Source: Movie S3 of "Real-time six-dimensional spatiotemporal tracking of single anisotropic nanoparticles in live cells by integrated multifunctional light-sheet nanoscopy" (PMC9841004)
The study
The authors build a multifunctional light-sheet microscope to follow position, speed and rotation of single tiny gold nanorods (5 × 15 nm) in living A549 human lung cancer cells. Some rods are coated with fucoidan (Fu-AuNRs).

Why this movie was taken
It is an inhibitor experiment. A549 cells were treated with dynasore hydrate, used to inhibit receptor-mediated endocytosis, incubated with Fu-AuNRs for 4 h, then imaged every 20 min for 1 h at the attaching (coverslip) side. Four rows are labelled 0, 20, 40 and 60 min; each plots RSI (probably relative scattering intensity) over 0-40 s. Small panels at right show the nanorod spot in two channels, LSPR (long-axis plasmon, 698 nm) and TSPR (short-axis plasmon, 532 nm). Red traces (upper, 1-2) appear to be LSPR and green (lower, 0-1) TSPR. Brightness in each channel depends on rod orientation. The cell at the top is a drawing. Scale bars 1 µm.

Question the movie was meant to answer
How do Fu-AuNRs at the attaching-side membrane move and rotate under dynasore, and does this change over 1 h?

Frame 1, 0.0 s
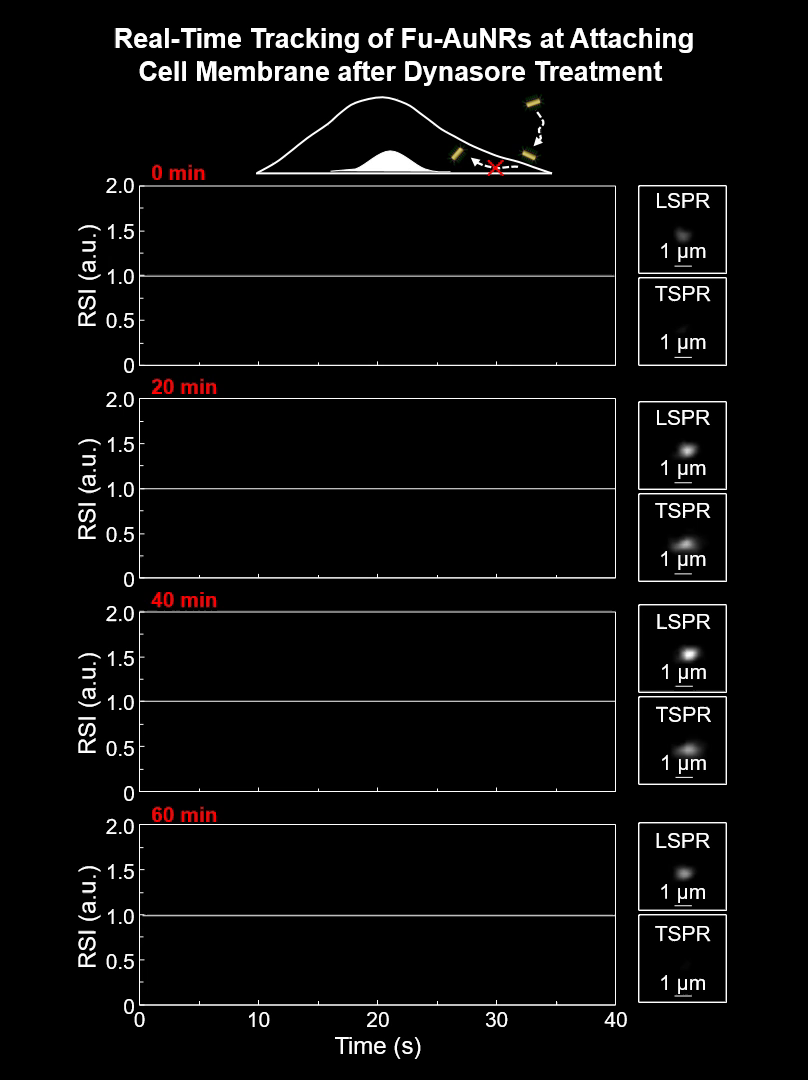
The system is the basal plasma membrane of an A549 lung cancer cell, where it faces the coverslip, with fucoidan-coated gold nanorods as probes. Fucoidan is a sulfated polysaccharide that, in other cells, binds surface receptors such as P-selectin (PMC11576749) and probably scavenger receptors; which receptor holds it here is not shown. Normally, bound cargo gathers in a membrane pit, and the GTPase dynamin constricts and cuts the pit's neck to release a vesicle. Dynasore inhibits dynamin, so rods should still bind but mostly fail to enter, as the drawing's crossed-out arrow proposes; it also lowers membrane cholesterol and disturbs actin without acting through dynamin (PMC4396812). A rod held by several receptors should turn less freely than one on a single flexible tether, so rotation can report how the membrane holds it.

At the start of each recording, a rod signal is present at all four time points, consistent with rods remaining at the membrane, though a spot alone cannot separate a surface rod from one in a stalled pit or a vesicle just beneath. Both signals are brighter at 20 and 40 min than at 0 and 60 min, where the short-axis signal is nearly absent. Because the two axes differ in the same direction, orientation, height in the light sheet or the moment sampled could each explain it. Whether this is one rod throughout is unknown. The traces are still empty, so nothing yet shows motion or rotation.

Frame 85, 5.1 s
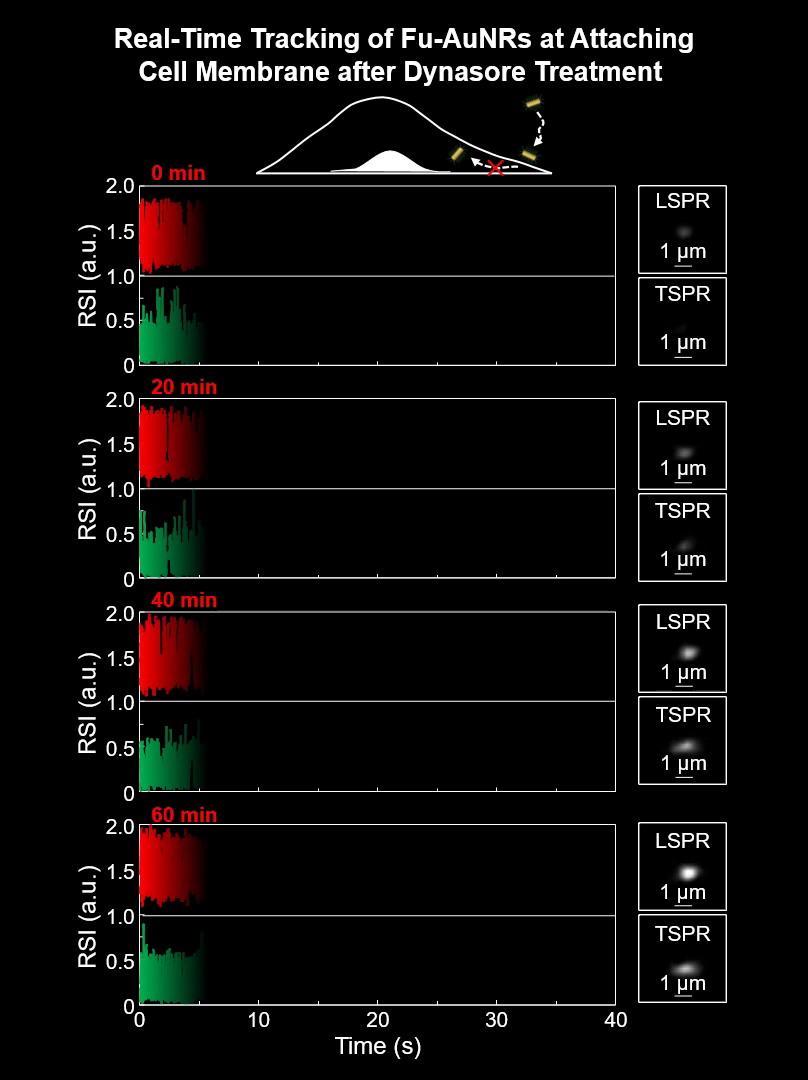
The rods at the basal membrane are probably still turning on their attachments, so blocking uptake has not visibly locked them in one state. In all four recordings, both signals swing densely: the long-axis signal covers most of its range, while the short-axis signal mostly stays below about 0.6, with brief higher peaks. Free rods of this size turn in about a microsecond in water (PMC10885195) and would largely average out in a camera exposure, so swings that come from turning would mean rotation slowed by a tether, perhaps a few fucoidan-receptor bonds. Dynamin inhibition would leave such bonds in place. In untreated A549 cells, larger transferrin-coated rods also flicker as they rotate on the membrane before uptake (PMC5638882).

The two signals rise and fall together in every recording, bright together at 60 min now and dim together at 0 and 20 min. Turning would do this if the two beams are polarised at right angles, but bobbing through focus or changing illumination would do it too, so the swings are not proof of rotation. The bright spots stay in place, though the panels may follow the rod. The short-axis differences at the start were momentary: that signal has since dimmed at 20 min and appeared at 60 min. So far, the four recordings look similar.

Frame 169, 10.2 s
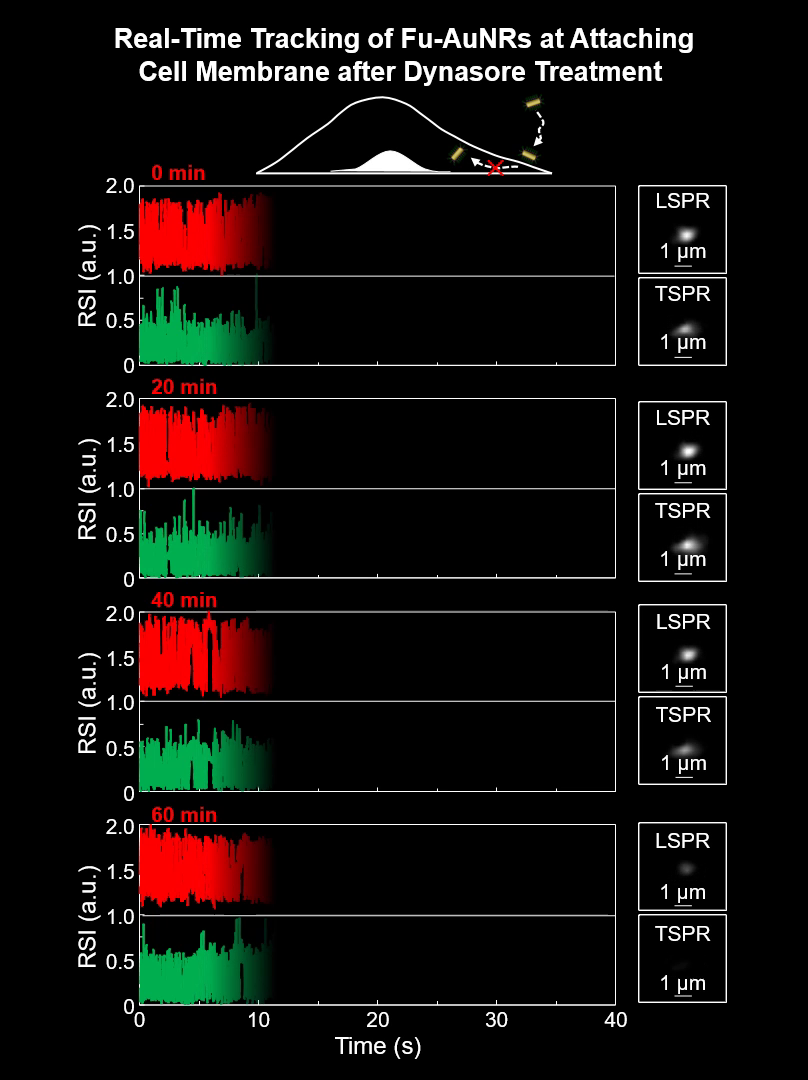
The rods probably still turn on their attachments to the basal membrane, and none settles into a lasting fixed state, as expected if dynasore leaves receptor binding intact. All four recordings keep swinging over the same range, with isolated short-axis peaks at 0 min (near 10 s) and 60 min (near 8.5 s).

The new detail is at 40 min: gaps of about 0.2-0.3 s near 4.4 and 5.9 s cross both traces, so this rod briefly stopped swinging and then resumed. At the second gap the long-axis signal stays close to its maximum while the short-axis signal rests at only about 0.3-0.45, as a rod held in one orientation would do; better focus alone should have raised both. A passing extra fucoidan-receptor bond, or contact with the membrane, could cause it; a tight grip by many receptors should last longer. Similar but slighter gaps at 20 and 60 min argue against a progressive change.

The two signals keep rising and falling together in all four recordings, so height changes may be mixed with turning. The bright spots show no clear travel, and entry cannot be judged from these panels.

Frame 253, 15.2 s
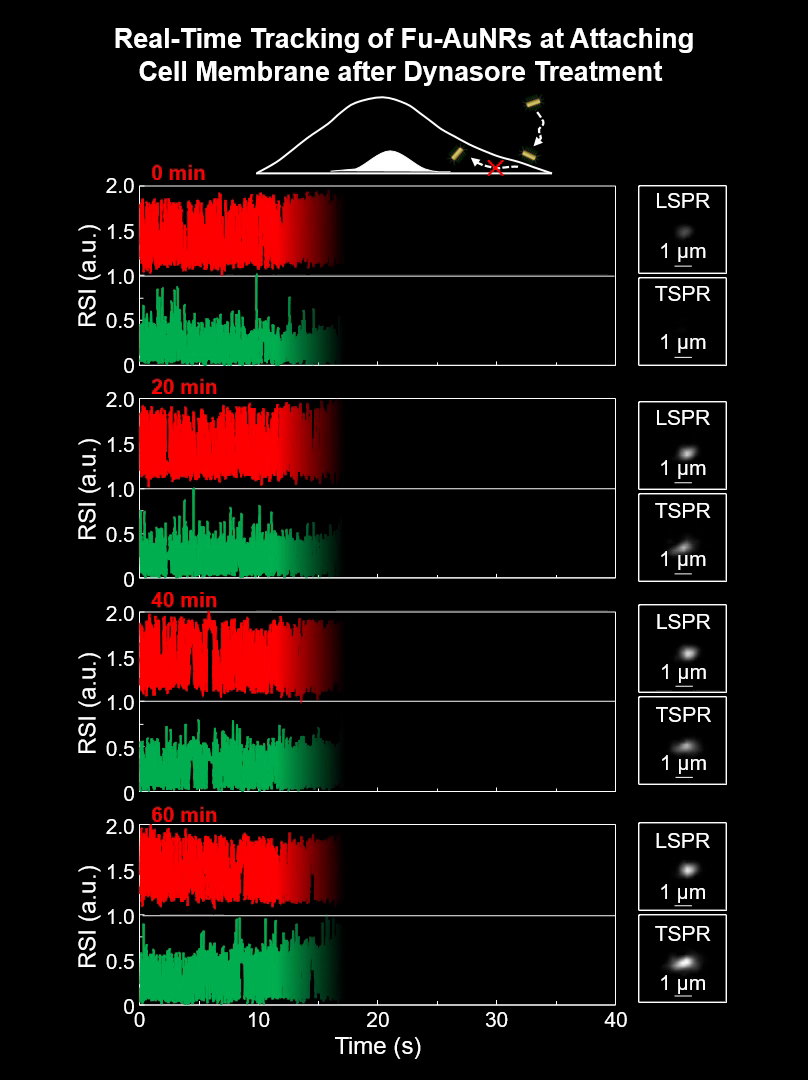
The rods probably keep turning on flexible attachments under dynasore, with no tightening of the membrane's grip over these five seconds. The long-axis signal still swings across nearly its full range in all four recordings, and no spot clearly travels.

The pauses at 40 min did not recur, so whatever held that rod probably let go, as a transient extra bond or membrane contact would. Slight gaps cross both traces at 0 min near 10.4 s and at 60 min near 14.5 s, the latter like the one near 8.7 s, so brief catching is not confined to the later recordings.

Short-axis peaks near full scale keep coming at 60 min, while 0 min adds only a smaller isolated one near 12.7 s. The 60 min rod may more often tilt or change height, but a different rod or scaling could explain this.

Both signals dim and recover together in all four recordings. Without the polarisation of the two beams, this cannot tell turning in the plane of the membrane from movement through focus. In other work on A549 cells, rods bound to receptors turned mainly in that plane (PMC5638882), which would fit the tethered reading here.

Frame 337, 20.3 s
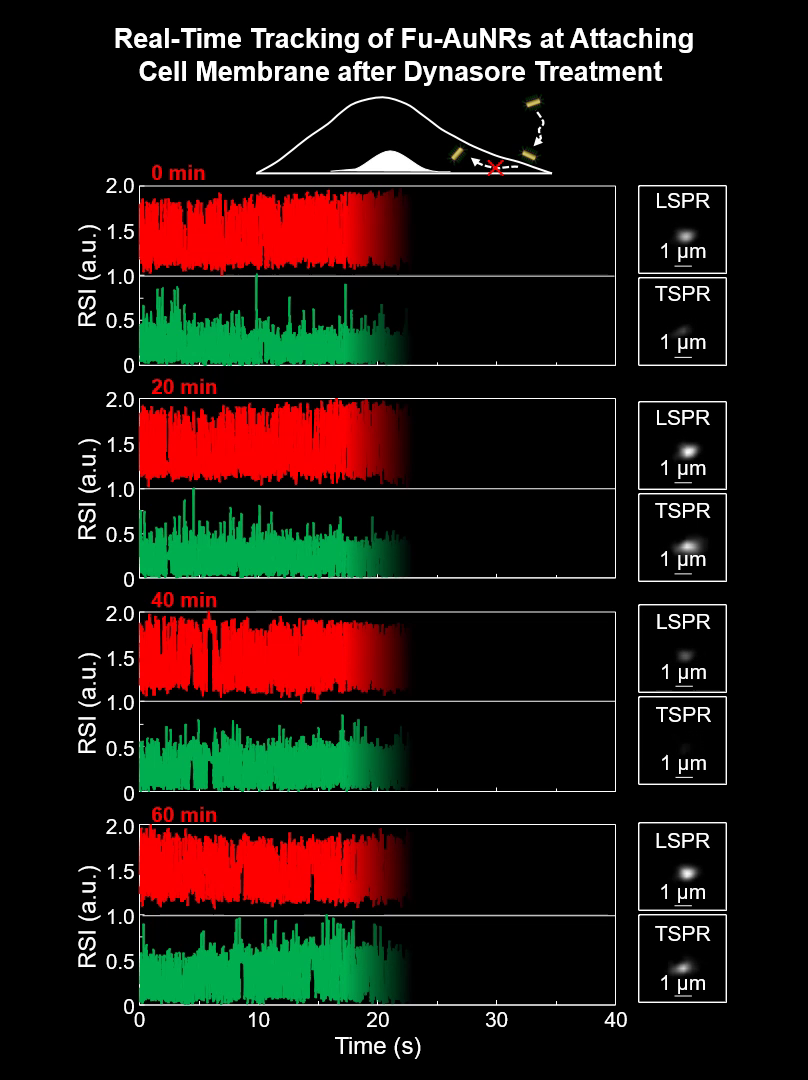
The rods still seem mobile on their attachments halfway through the recordings, so the membrane under dynasore shows no lasting tightening of its hold. The long-axis signal keeps its wide swings in all four recordings, and no spot clearly travels.

The main change is at 60 min, where short-axis peaks near full scale cluster between about 15 and 18 s and then thin out. The long-axis range does not rise with them, so a better-focused rod alone is an unlikely cause; the rod probably sampled a different set of tilts for a few seconds, as a loosened or shifted tether would allow. This is better evidence of turning than the dense swings, because one axis changes without the other. The other three show only isolated peaks, such as those near 17 s at 0 and 40 min.

The 60 min pause near 14.5 s, now fully drawn, lasts about 0.3 s and is missing its low values in both signals. The rod therefore did not dim or leave focus, which favours a brief hold in one orientation. Elsewhere both spots still brighten and dim together in all four recordings, so height changes remain possible.

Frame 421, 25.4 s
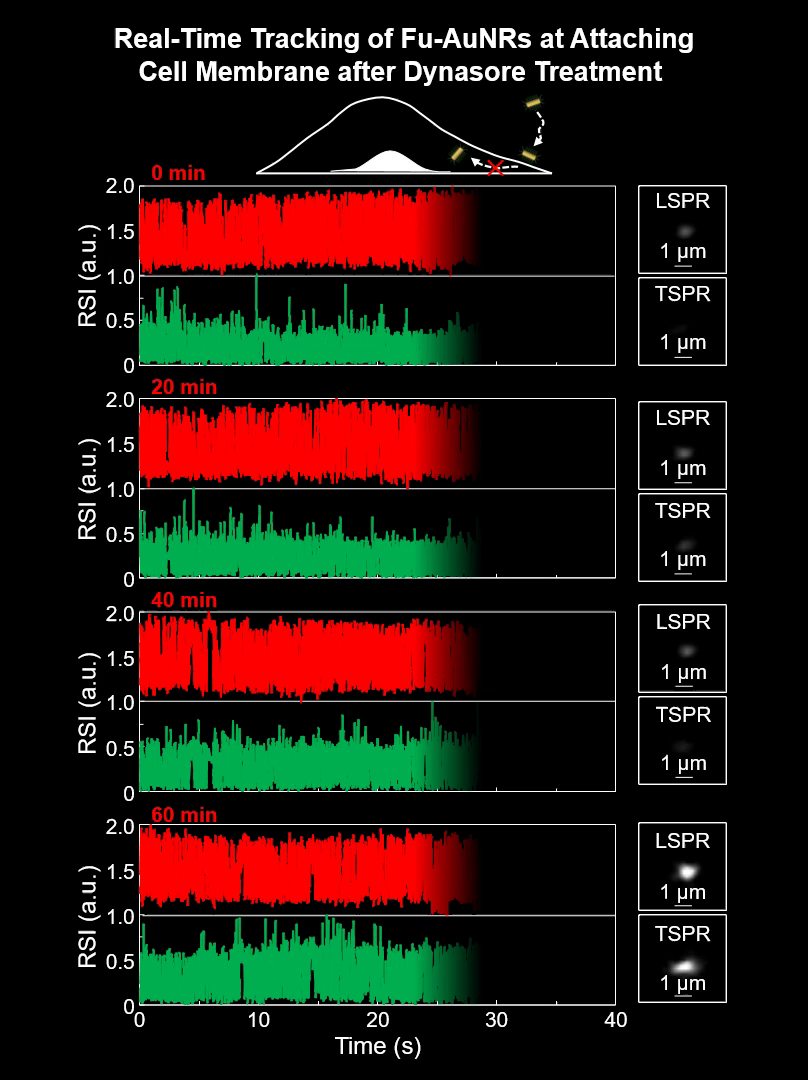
The rods probably keep turning on flexible attachments under dynasore, but the 40 and 60 min rods each show a brief change in how they are held. At 40 min, a narrow gap near 24 s crosses both traces, much slighter than the early ones. It is followed within about a second by that rod's highest short-axis peak. A transient bond that caught the rod and then let it swing into a new tilt would fit, though one pause and one peak could coincide by chance. That rod's pauses have therefore recurred, so occasional catching seems likelier than a single release.

At 60 min, the lowest long-axis values drop abruptly to the bottom of the scale between about 24.5 and 26 s, while wide swings continue. The rod may be tilting further from its usual range, but a focus or background shift could do the same: the short-axis signal already reaches close to zero at its lowest, so it could hardly show a matching fall.

The 0 and 20 min rods behave as before, and no spot travels clearly.

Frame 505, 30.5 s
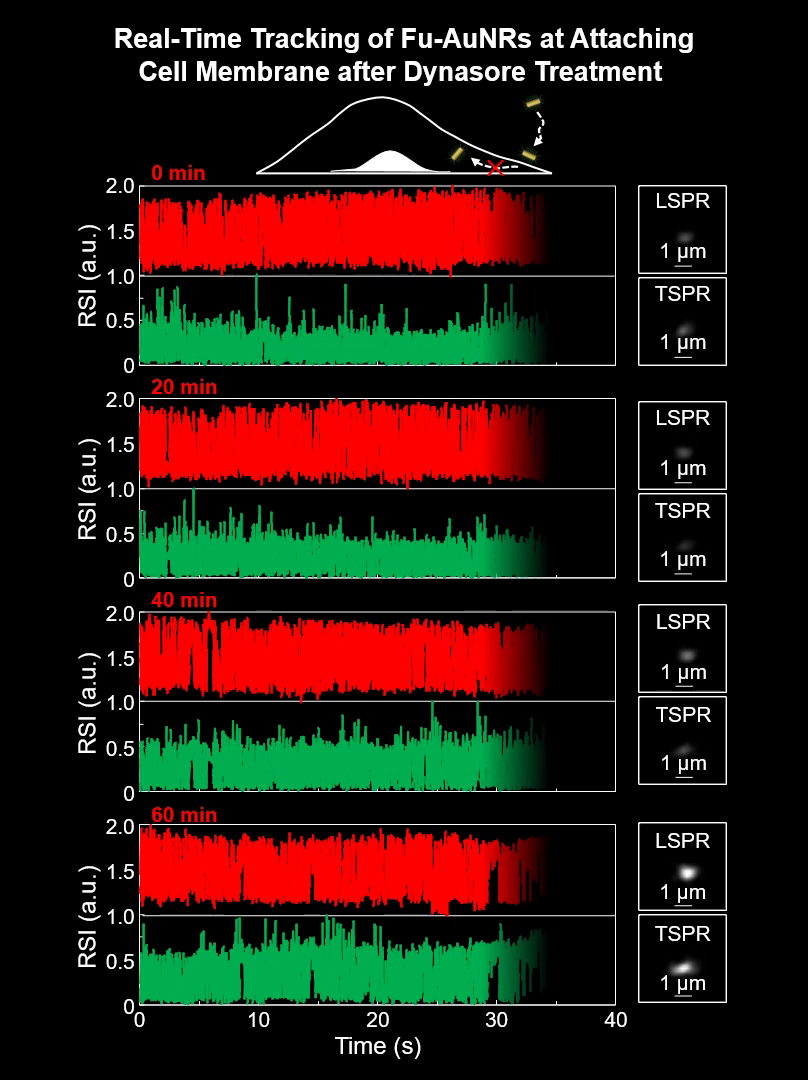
The 60 min rod is now caught longer and more often, the strongest sign yet that the membrane's hold on a rod can tighten briefly while dynamin is inhibited. Between about 29.3 and 30.1 s both of its signals lose their low values, longer than its earlier pauses of 0.2-0.3 s, and narrower gaps follow near 32-33 s in the still-fading traces. The rod stays toward the bright end of both signals, so it did not leave focus; it may be held near one orientation, or may simply have stopped bobbing. Extra fucoidan-receptor bonds, or crowding in a membrane pit that cannot pinch off, could hold it this way; a second rod or a background change could also raise the signal floor. Swings resume between gaps, so this is not lasting immobilization.

The 40 min rod reaches another full-scale short-axis peak near 28.5 s with no clear pause before it, which weakens my suggested link between catching and a new tilt. The 0 and 20 min rods keep swinging, with only isolated short-axis peaks, and no spot clearly travels.

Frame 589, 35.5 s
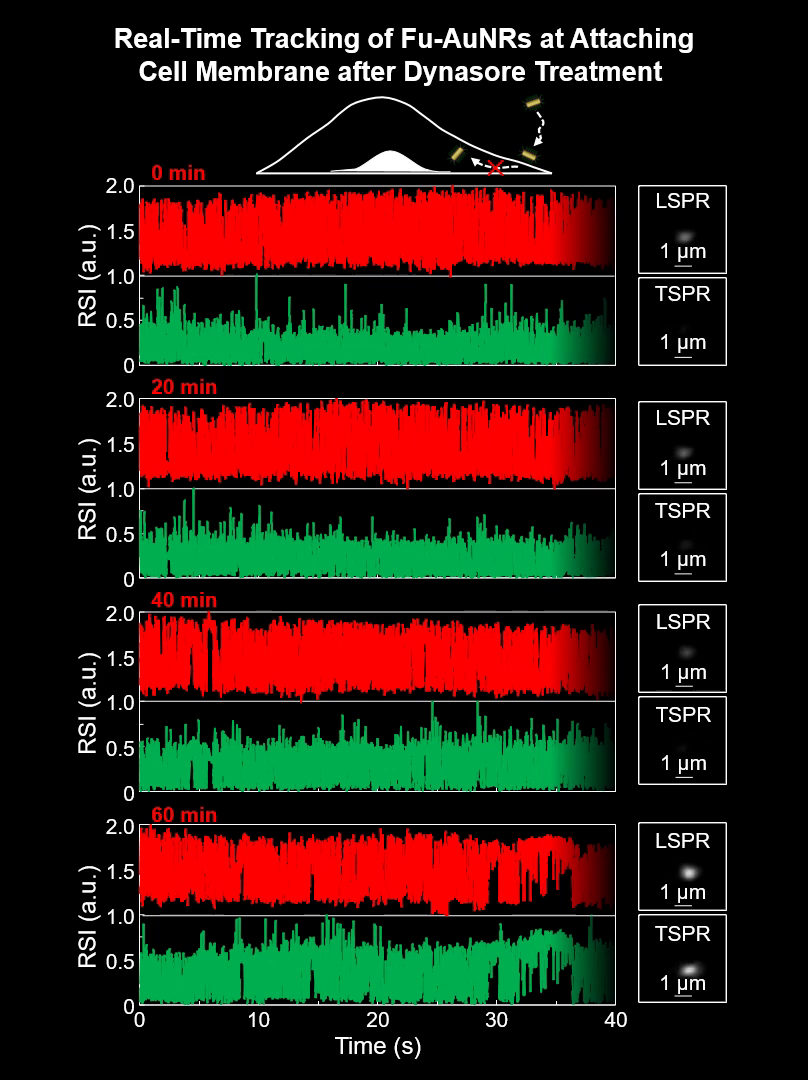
The 60 min rod goes through a restrained phase of several seconds and then breaks free, so the membrane's hold can tighten under dynasore yet still reverse. Between about 32 and 36.4 s, its low values become sparse in both signals, and both spots stay almost steadily bright for about 3 s, which no other recording shows. The short-axis upper limit climbs from about 0.7 to 0.85 in the first second or so, levels off, and eases to about 0.75 before the low values return abruptly near 36.4 s, in the fading part of the traces. A few fucoidan-receptor bonds accumulating and then giving way would fit, as would a rod drawn into a stalled pit and slipping out. In untreated A549 cells, transferrin-coated rods enclosed in clathrin-coated pits stay quiet for some tens of seconds (PMC5638882), so this hold is much shorter than a normal enclosure.

Both signals' upper limits rise together, the long-axis one only slightly, so the rod may also have shifted in height, or a second scatterer came close. An added background alone is less likely, because the floors rise more than the ceilings.

The 0, 20 and 40 min rods keep swinging without such a phase, so one rod's behaviour does not establish a trend over the hour.

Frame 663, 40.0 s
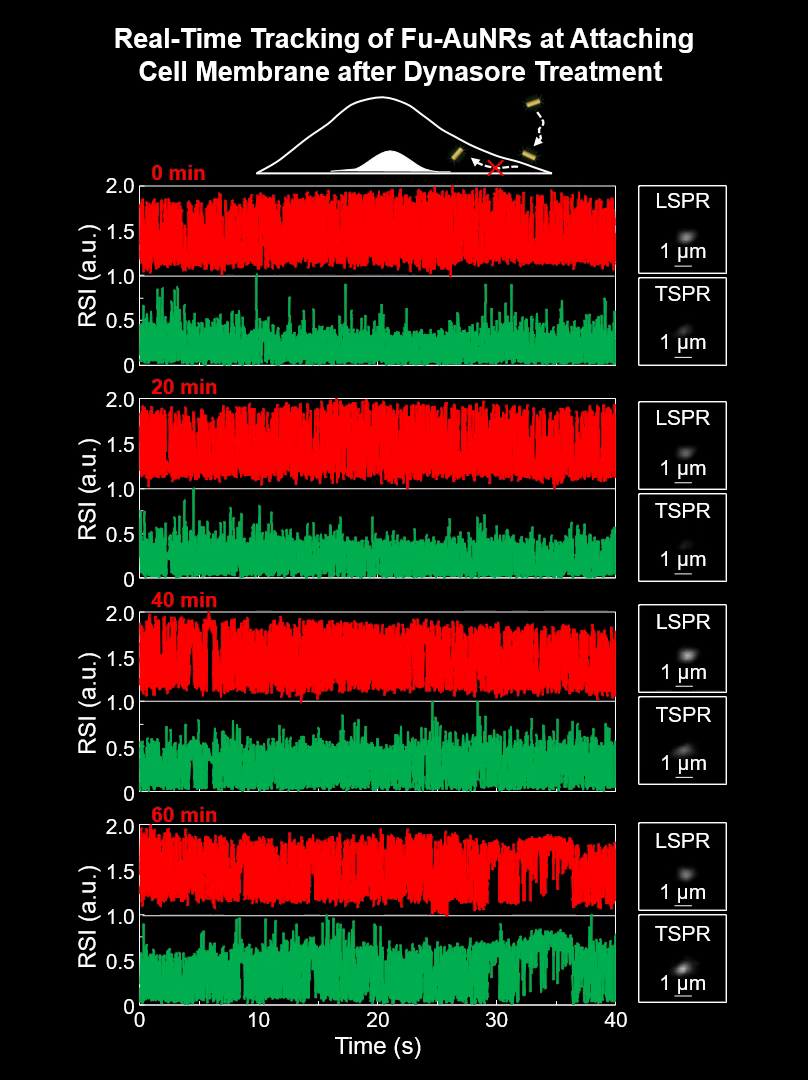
The 60 min rod stays free for the rest of the recording, so its tightened hold was reversible rather than the start of lasting capture. After about 36.5 s, low values are again dense in both signals, the raised upper limits fall back, and an isolated short-axis peak nears full scale around 38 s. Release from extra bonds or a stalled pit still fits, but the joint fall in both ceilings equally fits a return in height or a second scatterer leaving.

The 0, 20 and 40 min rods keep swinging to the end. The spots do not change in the last few seconds because their display is held, since the traces show no arrest.

Under dynasore, then, the rods stay in place and are probably held flexibly throughout the hour, with brief catches clearest at 40 and 60 min. In a companion recording of an untreated cell, a rod at the same side travels several micrometres over about 155 s, and its signals drift over several seconds. That contrast fits blocked uptake, but these recordings last only 40 s each. One recording per time point cannot establish a trend, and without a depth view, blocked entry remains the drawing's interpretation.

